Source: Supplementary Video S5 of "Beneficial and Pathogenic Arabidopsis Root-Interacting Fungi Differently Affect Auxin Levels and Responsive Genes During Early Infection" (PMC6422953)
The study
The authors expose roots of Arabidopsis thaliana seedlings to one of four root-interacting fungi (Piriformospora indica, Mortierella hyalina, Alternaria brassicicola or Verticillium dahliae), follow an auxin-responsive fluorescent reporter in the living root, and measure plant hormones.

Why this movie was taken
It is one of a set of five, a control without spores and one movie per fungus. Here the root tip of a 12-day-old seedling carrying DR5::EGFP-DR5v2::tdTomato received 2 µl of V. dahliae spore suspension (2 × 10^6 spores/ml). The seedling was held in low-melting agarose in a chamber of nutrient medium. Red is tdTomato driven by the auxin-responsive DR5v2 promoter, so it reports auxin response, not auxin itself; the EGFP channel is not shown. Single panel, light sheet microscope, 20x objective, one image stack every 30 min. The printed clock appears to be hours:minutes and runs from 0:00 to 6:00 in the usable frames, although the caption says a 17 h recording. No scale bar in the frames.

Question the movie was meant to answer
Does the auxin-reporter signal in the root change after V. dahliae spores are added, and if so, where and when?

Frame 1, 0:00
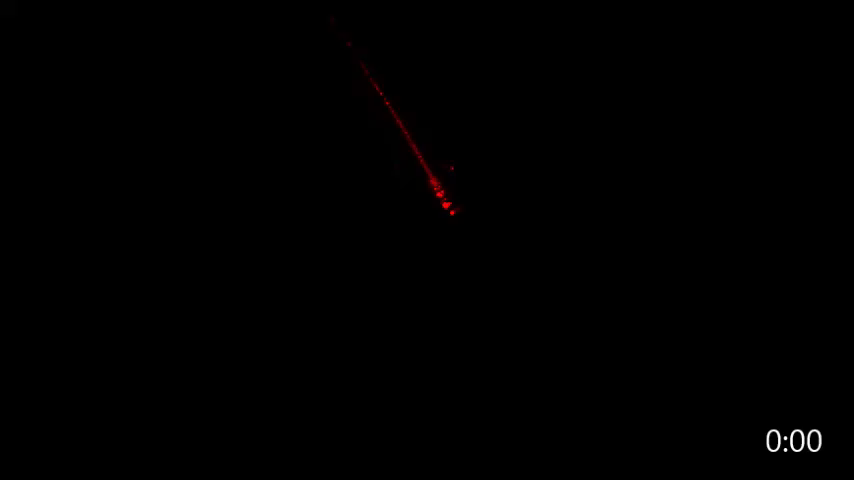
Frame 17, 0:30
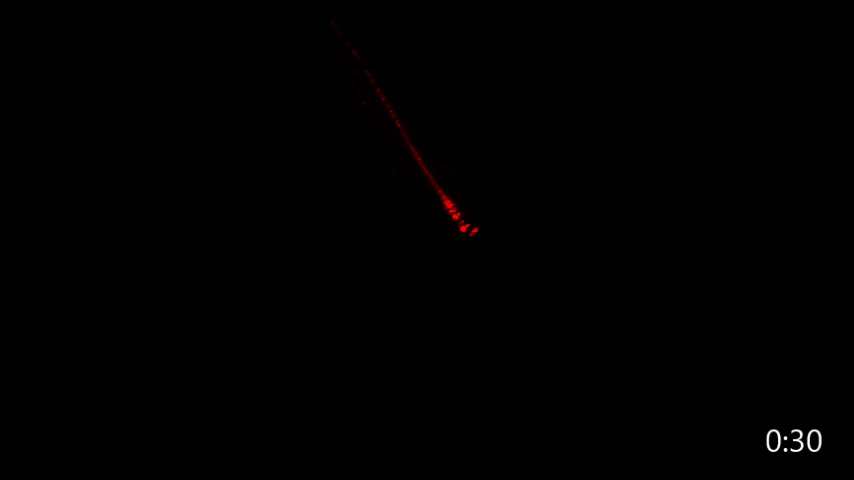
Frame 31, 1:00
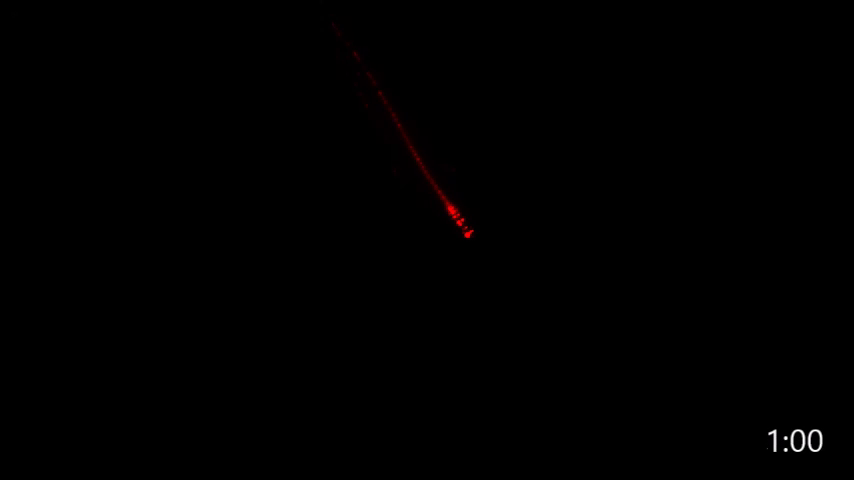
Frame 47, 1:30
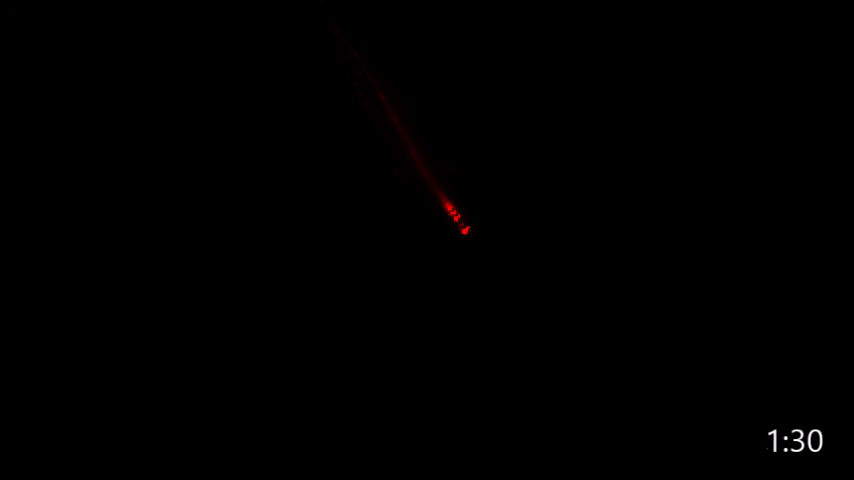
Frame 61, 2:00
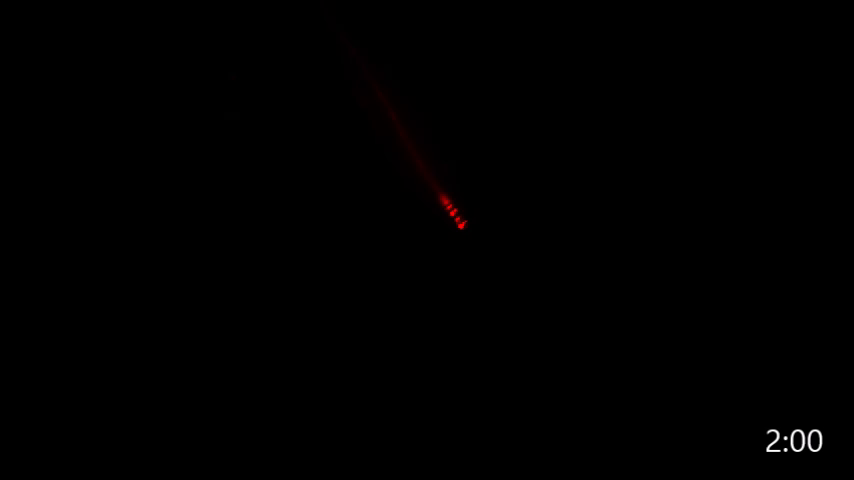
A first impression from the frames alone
The stele loses its cell-by-cell reporter pattern in the same half hour that the tip starts to retreat, while the apex stays sharp. Seen: at 1:00 the file is beaded and the tip still creeps forward. At 1:30 the beads have merged into a broad streak and the tip has drawn back, yet the apical clusters remain distinct. Established: tdTomato is stable, so lower DR5v2 activity should dim beads rather than spread them, and turgor loss releases elastic wall stretch. Inference: one event behind the apex, membrane or turgor failure starting in inner tissue, could cause both changes. Damage starting deep inside would be odd for a surface-applied fungus and would point to a diffusible factor, core hypoxia or a sensitive vascular cell type. The main rival is the root bending out of the imaged volume, which would also give blur and apparent shortening together.

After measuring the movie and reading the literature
Root nuclei smear out, tip last
In one root given Verticillium spores, the glowing spots in the central strand dissolved into a faint smear in the same half hour that growth reversed, while the tip stayed sharp for about two more hours, which looks more like root cells dying in sequence than like a reporter being switched off.

What cannot be tested comes first: no viability dye, raw stack, spore-free filtrate control or replicate root is available. Death is inferred from how the reporter moves and how the root shortens.

In the one V. dahliae root, growth is still forward at 1:00 and the central strand shows separate beads, presumably nuclei. One acquisition step later the strand is wider (5.5 to 9.0 px), its peak is halved, its integrated signal is down only 17%, and bead contrast behind the tip has fallen by half or more. Apical contrast is unchanged. The tip has moved back about 5 px while the base stays still. The apical cluster dissolves at 4:00-5:00. The observation is confirmed. Width alone is a weak sign, since the control also drifts to 9 px without losing beads, and apical nuclei are close to saturation.

Artificial blur of the 1:00 frame cannot imitate this, because it blurs the apex and conserves light. Tilt or a base-only loss of focus is unlikely but not excluded.

The second pathogen carries the argument. In A. brassicicola between 2:00 and 2:30, lateral beads lose most contrast (0.72 to 0.27) at almost constant mean signal (22.7 to 21.6): the light spreads rather than fades. The upper strand smears at the same time, the apex half an hour later, and the root ends as a shorter outline. So the sequence occurs in 2 of 2 pathogen roots and 0 of 2 readable non-pathogen roots; M. hyalina is unreadable.

One event combining loss of nuclear retention and turgor is therefore plausible. A start deep inside the root is not supported. The flank spots that appeared to outlast the strand are compression copies (up to 97% identical pixels), and in A. brassicicola lateral and central beads smear together. The visible order runs along the root, with exceptions: an outermost tip cell and a side dot faded before or with the strand. The cause, fungal factor or handling, is untested.

The paper goes part of the way. Its Results speak of inhibited reporter activation; its Discussion mentions tissue destruction as data not shown and toxic effects. Figure 3B plots maximum intensity, which hides redistribution. Three of three early V. dahliae panels in Figure 3A fit other movie times: '0h' about 3:00, '1h' 0:00, '3h' about 1:00.

Release of nuclear fluorescent protein is an established mark of death in Arabidopsis root cap cells (PMC7615778). What remains new is modest: the order and timing in two single roots. It is a lead, and a reason to add a viability marker before reading these curves as auxin regulation.

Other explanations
Tilt or bending, or shootward part leaving the imaged volume: about 8%. For: coarse stacks ('20 um z-thickness', 6.68 um sheet), and a base-only focus loss would leave the apex sharp. Against: stepwise broadening to root width, later loss of the apex, simultaneous growth reversal, recurrence in the second pathogen. Base-pivoted tilt would displace the tip most and need about 12 degrees from flat for 5 of about 240 px (inference). Uniform defocus: under 3%, fails the blur test. Reporter repression alone: about 4%; does not explain spread at conserved signal or shrinkage. Bleaching or phototoxicity: about 3%; 2 of 2 readable non-pathogen roots with the same stated settings keep growing. Codec: under 2% for the stele, but real for the flank spots. Separately, if it is death, the cause could be handling, drying or anoxia rather than fungus: about 15%, since n = 1 per fungus in the movies.

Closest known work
Nearest opened: PMC7615778. Same: NLS fluorescent proteins, including NLS-tdTOMATO, leave the nucleus abruptly in dying Arabidopsis root cells and are used as the death reference. Differs: developmental death in the root cap, no fungus, single-cell resolution with dyes. PMC6422953 (source, opened): reporter loss, tissue destruction as data not shown, toxins proposed. PMC4198706 (opened in passages): V. dahliae exudate raises root cytosolic calcium; no death timing seen. PMC8571369 (opened in passages): fungal toxins enter root cells in hours, tolerance scored over days. PMC5853854 (opened in passages): tissue- and zone-specific ion changes under hypoxia over 1-72 h; relevant to core hypoxia, but no rapid rupture seen. PMC12189932: listing only. Left as new: only the order and timing along the root in these two pathogen movies, and the apparent figure misordering.

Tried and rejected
Uniform blur rejected. 'Inside first': the flank-spot hint is withdrawn as codec copying, and A. brassicicola shows lateral and central beads together. Whole-root sharpness index: insensitive at 1:30 in the main movie. Straightening failed on memory; a check stopped early and was rerun; A. brassicicola straightened profiles after 3:00 are invalid, so only outlines are used. Its fixed apex box at 3:00 in a check is empty because the tip has moved. First brightened crop missed the root. Lengths are kept in pixels because the movies carry no bar.

